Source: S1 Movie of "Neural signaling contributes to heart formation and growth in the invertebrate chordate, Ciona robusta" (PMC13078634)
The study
The authors describe the cells of the Ciona heart and test, with drugs and CRISPR-Cas9, whether Wnt signalling and the neuropeptide tachykinin affect it. The heart is a myocardial tube inside a pericardium; a row of small cells, the undifferentiated line, runs along one side of the tube.

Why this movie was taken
It is the control for a tachykinin knockdown. A living day-10 juvenile (D10, counted from fertilization) had been electroporated with PC2>Cas9, which drives Cas9 in PC2-positive (peptidergic) neurons, and an sgRNA targeting GFP instead of tachykinin. Plasmid uptake is mosaic. The frames are a single greyscale panel that looks like transmitted light; no fluorescent marker is visible, although the methods list PC2>Kaede in the electroporation mix. There are 95 frames, with no printed labels, clock or scale bar; frame interval and scale are not given. No structure is labelled in the frames.

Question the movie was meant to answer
What does the heart look like in a control juvenile, and how, if at all, does it move?

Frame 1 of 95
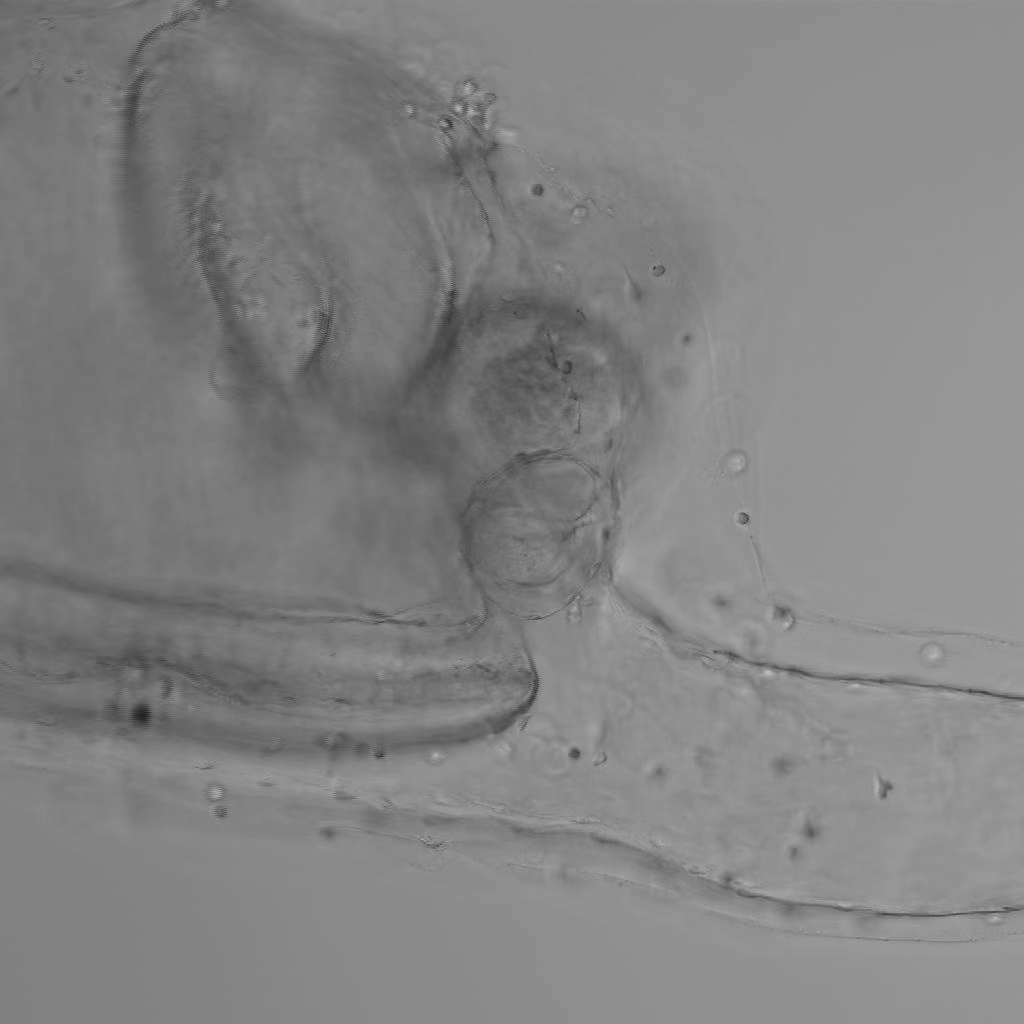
The heart appears to be the thin-walled, rounded sac between the blunt end of the probable endostyle, the mucus-secreting groove along the pharynx floor, and a granular rounded organ, probably stomach. This identification rests on position and form. The outer wall would be pericardium, and the curved folds inside it the myocardial tube, bent or seen partly end-on; the Ciona heart is known to bend sharply in the middle (PMC5160921). The undifferentiated line cannot be told apart.

In Ciona generally, the myocardium is a single layer of striated myoepithelial cells (PMC5023151). Contraction waves start near one end of the tube and wring it toward the other, and the direction reverses periodically. Blood leaves through open spaces without valves, so the rounded cells scattered through the stalk are probably haemocytes in this open circulation. The beat is myogenic, which leaves open whether neuropeptides tune it or support heart tissue.

This control carries Cas9 in peptidergic neurons, but its guide targets GFP, so tachykinin should remain intact. It sets the baseline for the knockdown.

At this moment the sac is rounded, and its folds divide the tube at a waist. Comb-like edges, as on the endostyle tip, are a capture effect and do not report movement. A single frame cannot show a beat, its phase or its direction.

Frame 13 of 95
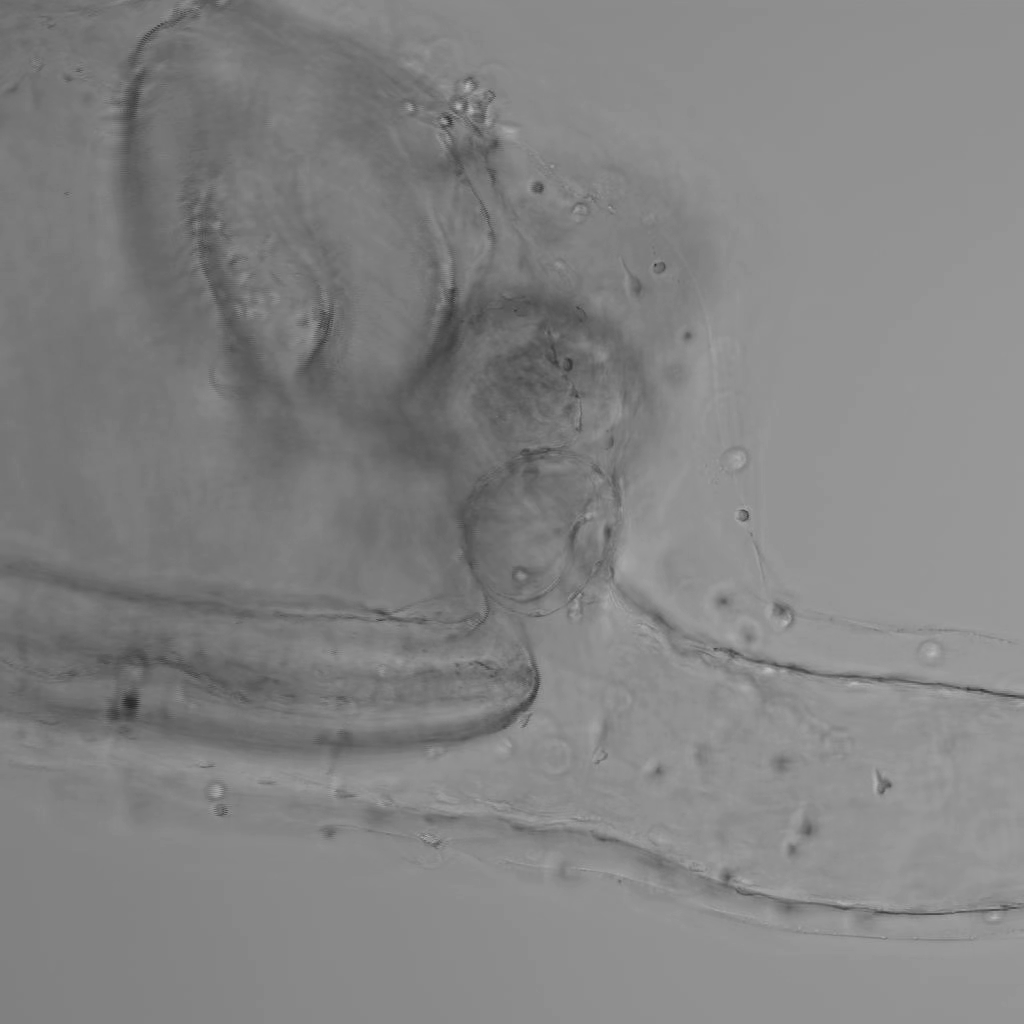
The heart is beating, and it drives blood away from itself beneath the endostyle. In frames 1-5 a train of probable haemocytes there shifts step by step away from the heart, and at 3-5 and 8-9 blurred cells pass from the heart toward the endostyle tip. Pumping is therefore probably from the stomach side toward the endostyle. A large dark body in this channel also shifts about half its width away from the heart at 7-10, as if dragged by the stream.

The myocardial tube is broad at 4 and then hardly changes shape at 7-9, so the creases there belong to a lull between beats rather than a passing contraction. The next beat comes at 10-12: a waist cuts off a stomach-side lobe at 11, and by 12 that part has narrowed while the endostyle side is full. By 13 the stomach side has refilled. Myoepithelial cells presumably shorten in sequence to move the blood.

The pericardium and neighbouring organs barely move, which supports the identification as heart and argues against whole-body squeezing. Without a frame interval the rate is unknown, and one control cannot show whether tachykinin contributes.

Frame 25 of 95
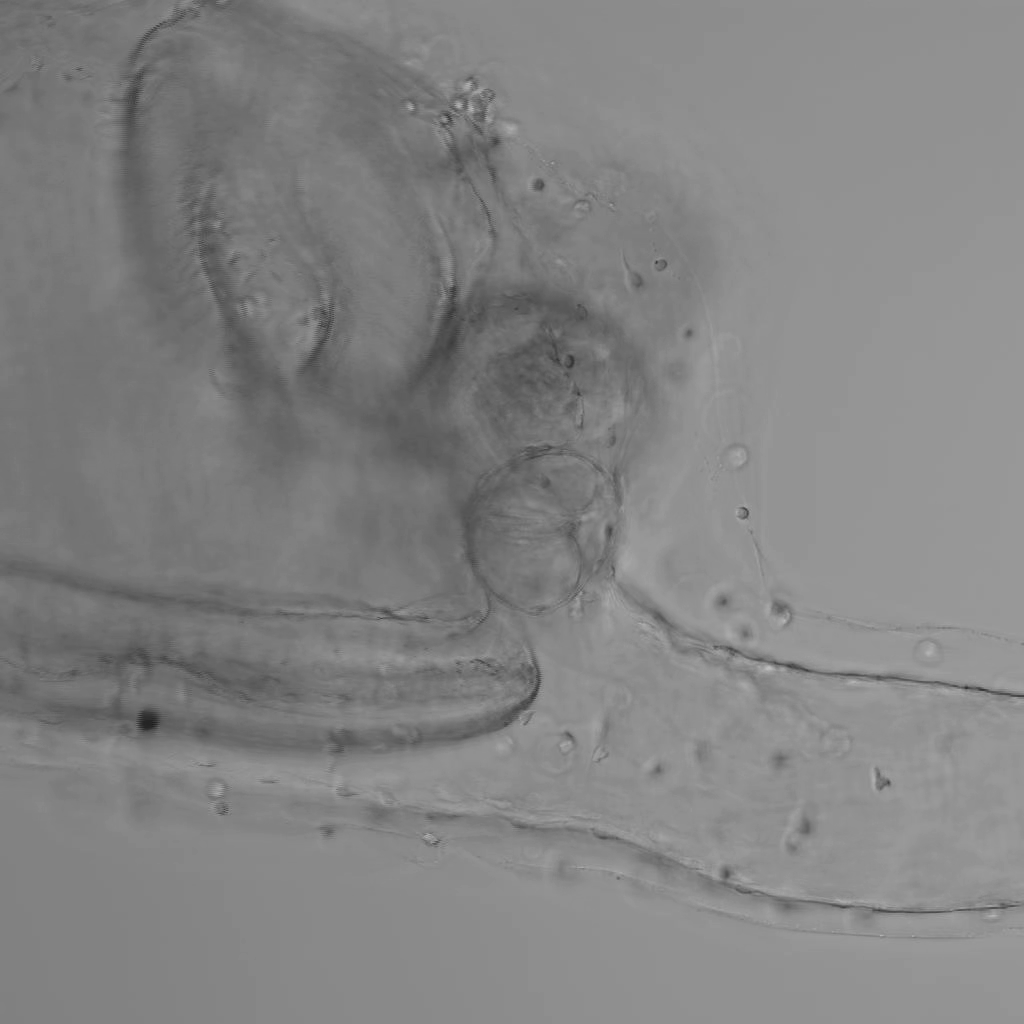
The heart pauses and then pumps blood the other way. A beat at 15 pinches off the stomach-side lobe, and at 16 that part is narrow while the endostyle side is full. The tube then changes little from 18 to 21, being nearly identical at 19 and 20. Over the same frames the endostyle channel is almost free of moving cells, and a blurred cell at the endostyle tip stays in one place. So blood has stopped too.

From 22 a group of probable haemocytes appears in the channel and moves toward the heart, and the dark body steps about one body-width heartward between 21 and 24. This is best read as a pump reversal: blood left the heart under the endostyle before the pause and returns by the same route after it. Tunicate hearts reverse in this way periodically (PMC5160921); the usual explanation is a switch in which end paces the tube, which is not visible here.

At 25 the beat is strong again. The tube is pinched at a waist with fine pleats across it and a rounded part on either side, which fits local wringing. The pericardium keeps its outline, probably because its fluid shifts into the space the tube vacates.

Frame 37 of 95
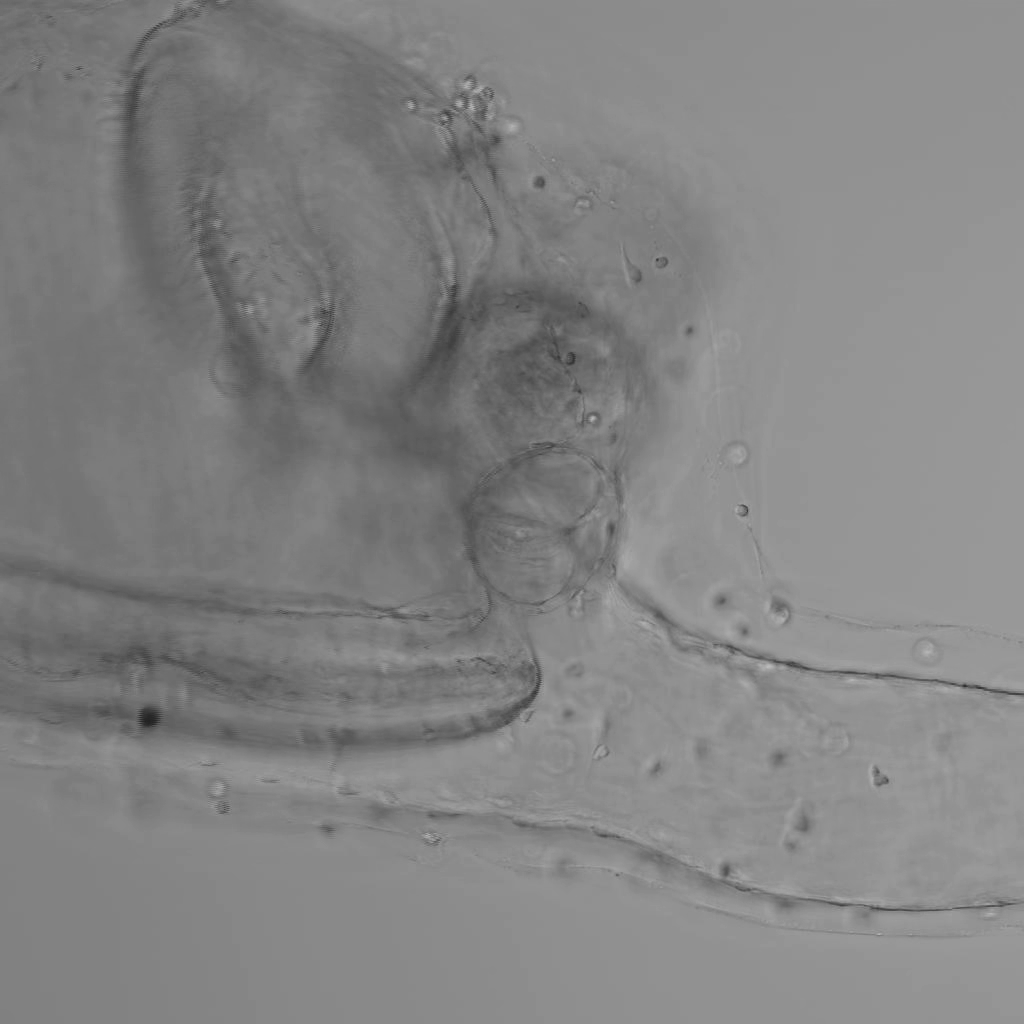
The heart beats steadily, at about 28, 33 and 37, and draws blood toward itself along the endostyle. One dark haemocyte-like cell advances heartward at 28, 29 and 30, and a square-looking one moves the same way at 28-29; steps range from about a quarter of the heart's width to nearly its whole width per frame. The direction seen after the pause is thus maintained, so blood probably enters the tube at its endostyle end and leaves on the stomach side.

The beat at 31-34 shows how the two halves alternate. At 31 the endostyle-side part is wide and pleats lie in the stomach-side half, whose outer part is narrow. At 32-33 the stomach-side part fills out to the pericardium across a sharp waist, and by 33-34 the endostyle-side end has pulled away from the pericardium. This fits blood passing from one half to the other, although with only about five views per beat the fold positions alone would not fix a direction.

Rounded cells, probably haemocytes, lie within the tube in several frames, and one settles between heart and stomach by 37. Several cells in the stalk stay put throughout, so they are probably attached or outside the main stream.

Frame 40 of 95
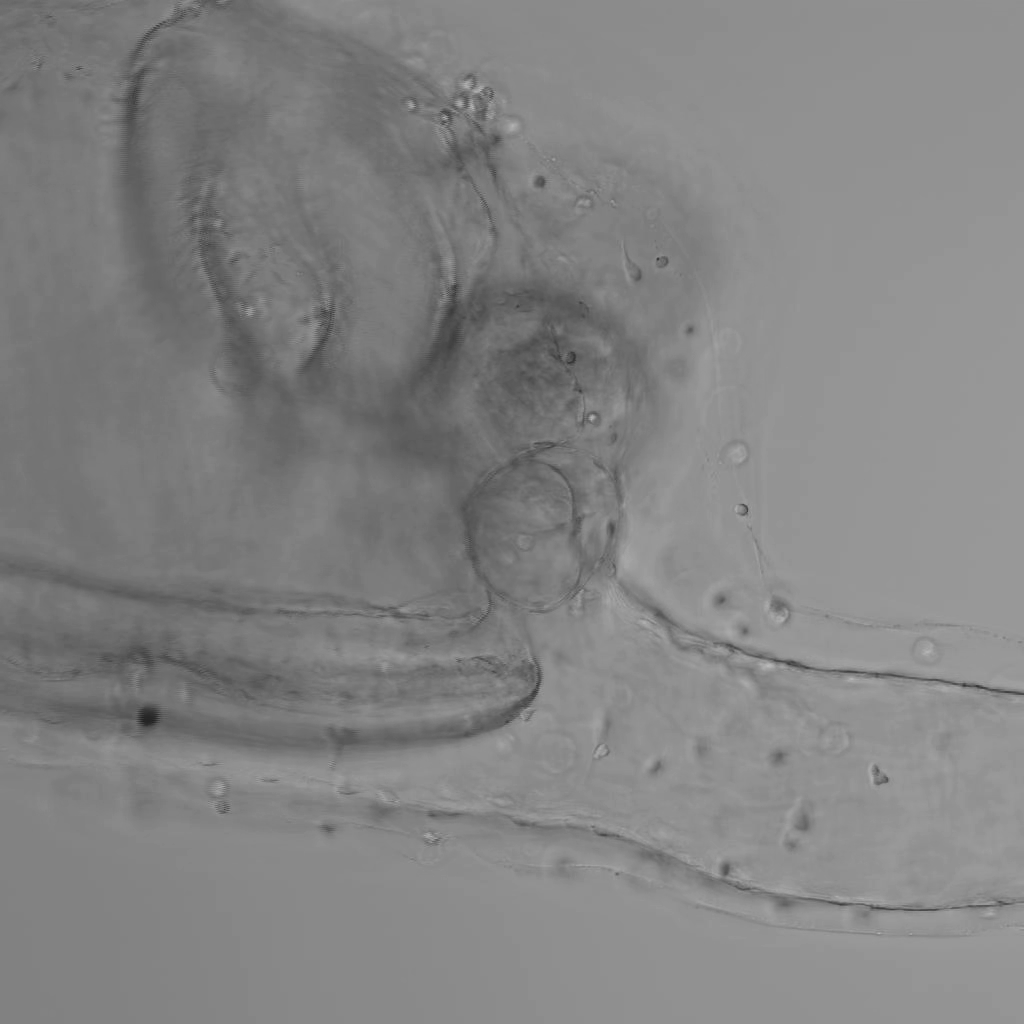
The myocardial tube relaxes and refills: the deep waist and pleats of frame 37 are largely gone by 38, when the endostyle-side end is still drawn away from the pericardium, and by 39 the tube is a broad, smooth-walled chamber. Its myoepithelial cells have presumably lengthened again as calcium is cleared and their myofibrils disengage, letting the twisted wall unfold. Pale bodies, probably haemocytes, lie within its outline at 39, and a distinct rounded one at 40, consistent with blood entering the widened lumen. On the stalk-facing side, a gap remains between the tube and the pericardium, probably the fluid-filled pericardial cavity.

At 40 a short crease indents the stalk-facing wall close to where the waist met it at 37. This could be the next constriction starting, or a standing bend in the tube, so part of the earlier waist may be anatomy rather than contraction.

Beneath the endostyle, what is probably one cell advances toward the heart at 37, 38, 39 and 40, speeding up on the way. Blood is therefore still arriving at the endostyle end of the heart while the tube refills.

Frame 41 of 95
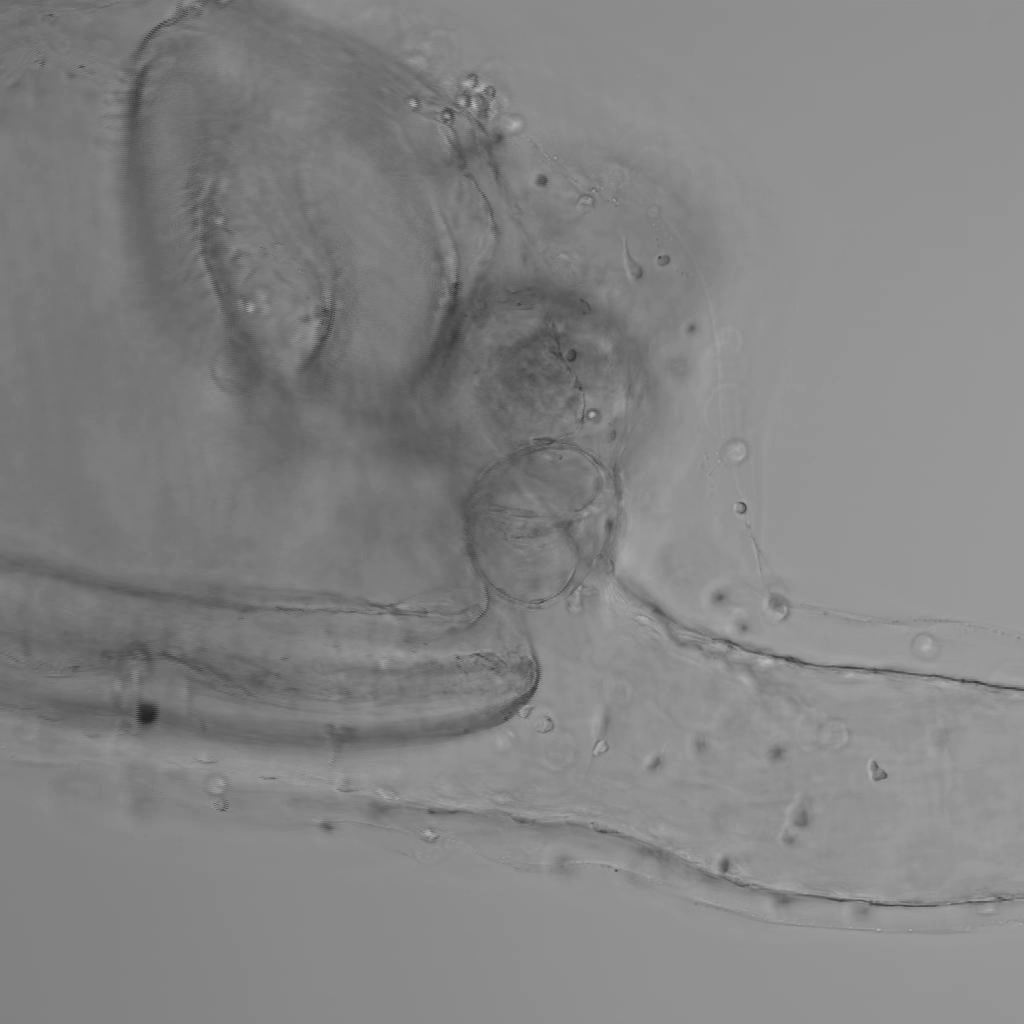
The myocardial tube contracts again across its middle. In one frame interval the short crease of frame 40 becomes a deep notch in the stalk-facing wall, and fine pleats now run from it nearly to the opposite side. This favours the crease having been the start of a constriction, although the waist's return to about the same place as in frame 37 suggests that a bend may also help set where the wall folds.

The stomach-side part, narrow at 40, bulges toward the stalk, nearly closing the gap to the pericardium there, while a gap remains beside the rounded endostyle-side part. Probably the myoepithelial cells at the waist are shortening and displacing blood into a still-relaxed segment, which stretches and pushes pericardial fluid aside; the twisting tube could also swing outward. Filling of the stomach-side part fits the heartward stream seen beneath the endostyle up to 40, if blood enters at the endostyle end and is passed on.

The rounded cell seen in the lumen is no longer visible, and another appears beneath the endostyle tip. They cannot be matched, so this frame alone does not add to the direction.

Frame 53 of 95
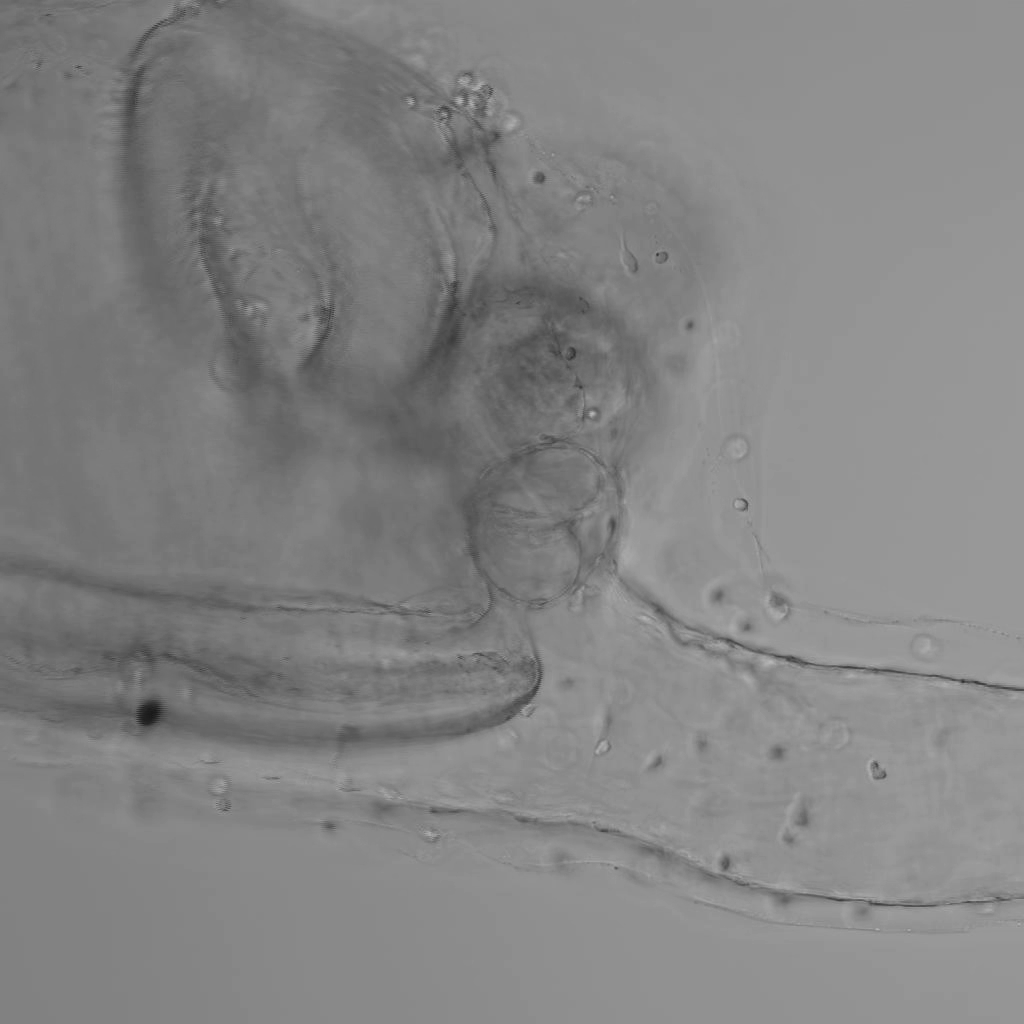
The heart keeps cycling, with contractions near 42, 47-48 and 53, about five to six frames apart. The waist and stalk-facing notch at 53 lie almost exactly where they were at 41, which strengthens the idea that a bend gives contracting myoepithelial cells a preferred place to fold the wall. In each cycle the stomach-side part swells to the pericardium as the waist deepens; at 43 and 48-49 the endostyle-side end is then drawn away from the pericardium.

Beneath the endostyle, blood still runs toward the heart: a probable haemocyte moves heartward from 43 to 44 by most of a heart-width. A second dark body arrives from the end away from the heart at 43-44, jumps at 45, stalls at 46-48, then advances until it overlaps the resident dark body at 52-53. It goes the same way as the haemocytes, and the resident body moved away from the heart before the pause and back after it. Both are therefore probably large blood-borne bodies dragged along or caught on the channel wall, although food carried in pharyngeal mucus cannot be excluded. The newcomer is blurrier, so it may lie at another depth and overlap need not mean contact.

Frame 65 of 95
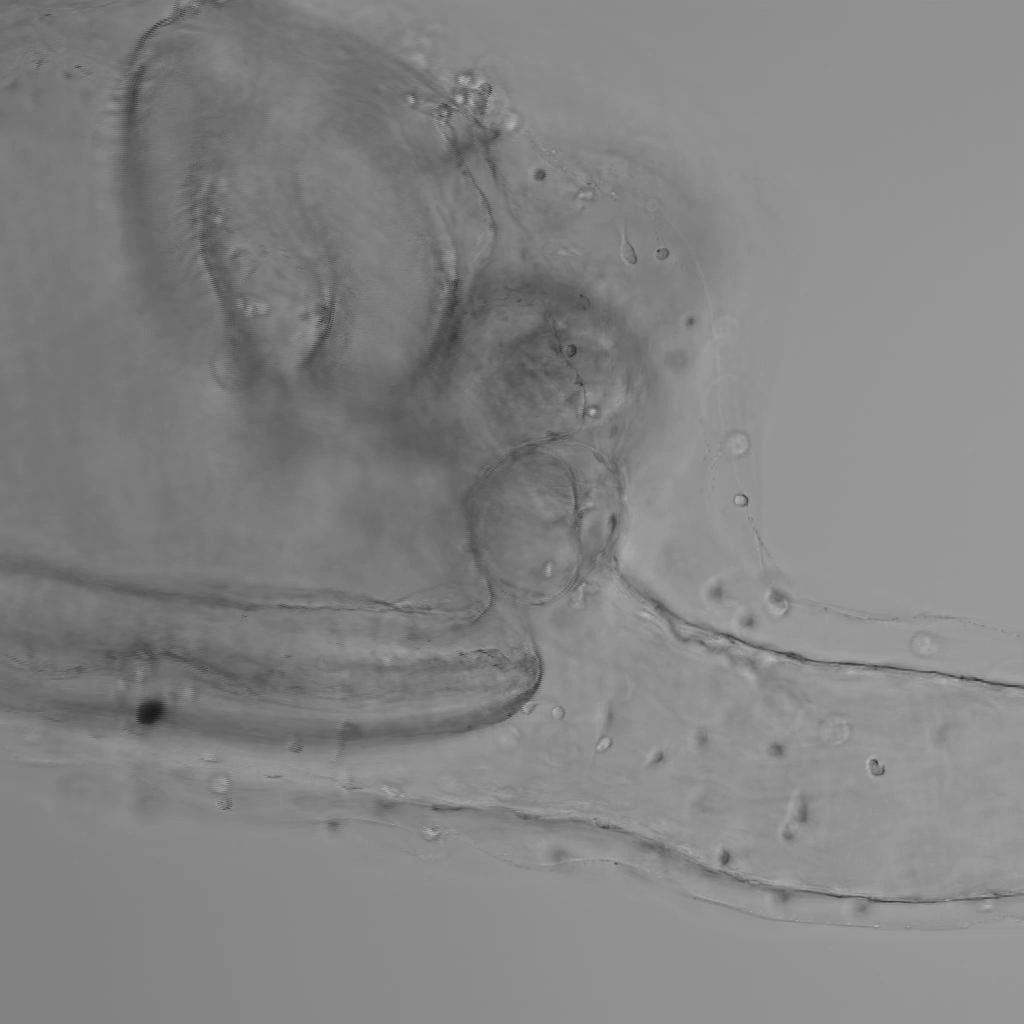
The heart keeps alternating between contraction and refilling, with contractions at 53-54, 59 and 63, so a beat takes about four to six frames. The myocardial tube is broad at 57, 61 and 65. At 54 the stomach-side part is at its fullest while the endostyle-side end has pulled off the pericardium; by 56-57 the stomach-side part has narrowed and the endostyle side is full again. The two halves thus fill by turns, as expected when one part squeezes blood into the next.

The pleats disappear each time the tube opens, as expected when myoepithelial cells shorten and lengthen again, yet a small stalk-facing kink remains at 57 and 65. That weakens the frame 41 reading of the crease as simply the start of a constriction: a standing bend probably deepens with each contraction.

Haemocyte-like cells still travel heartward: one under the endostyle at 57-58, and what may be one blurred cell rising from near the endostyle tip to the heart's lower edge at 63-65. At 65 an elongated cell lies within the widened tube toward its endostyle end, consistent with filling from there. The overlapping dark bodies hardly move through these beats, so they are probably caught on the channel wall.

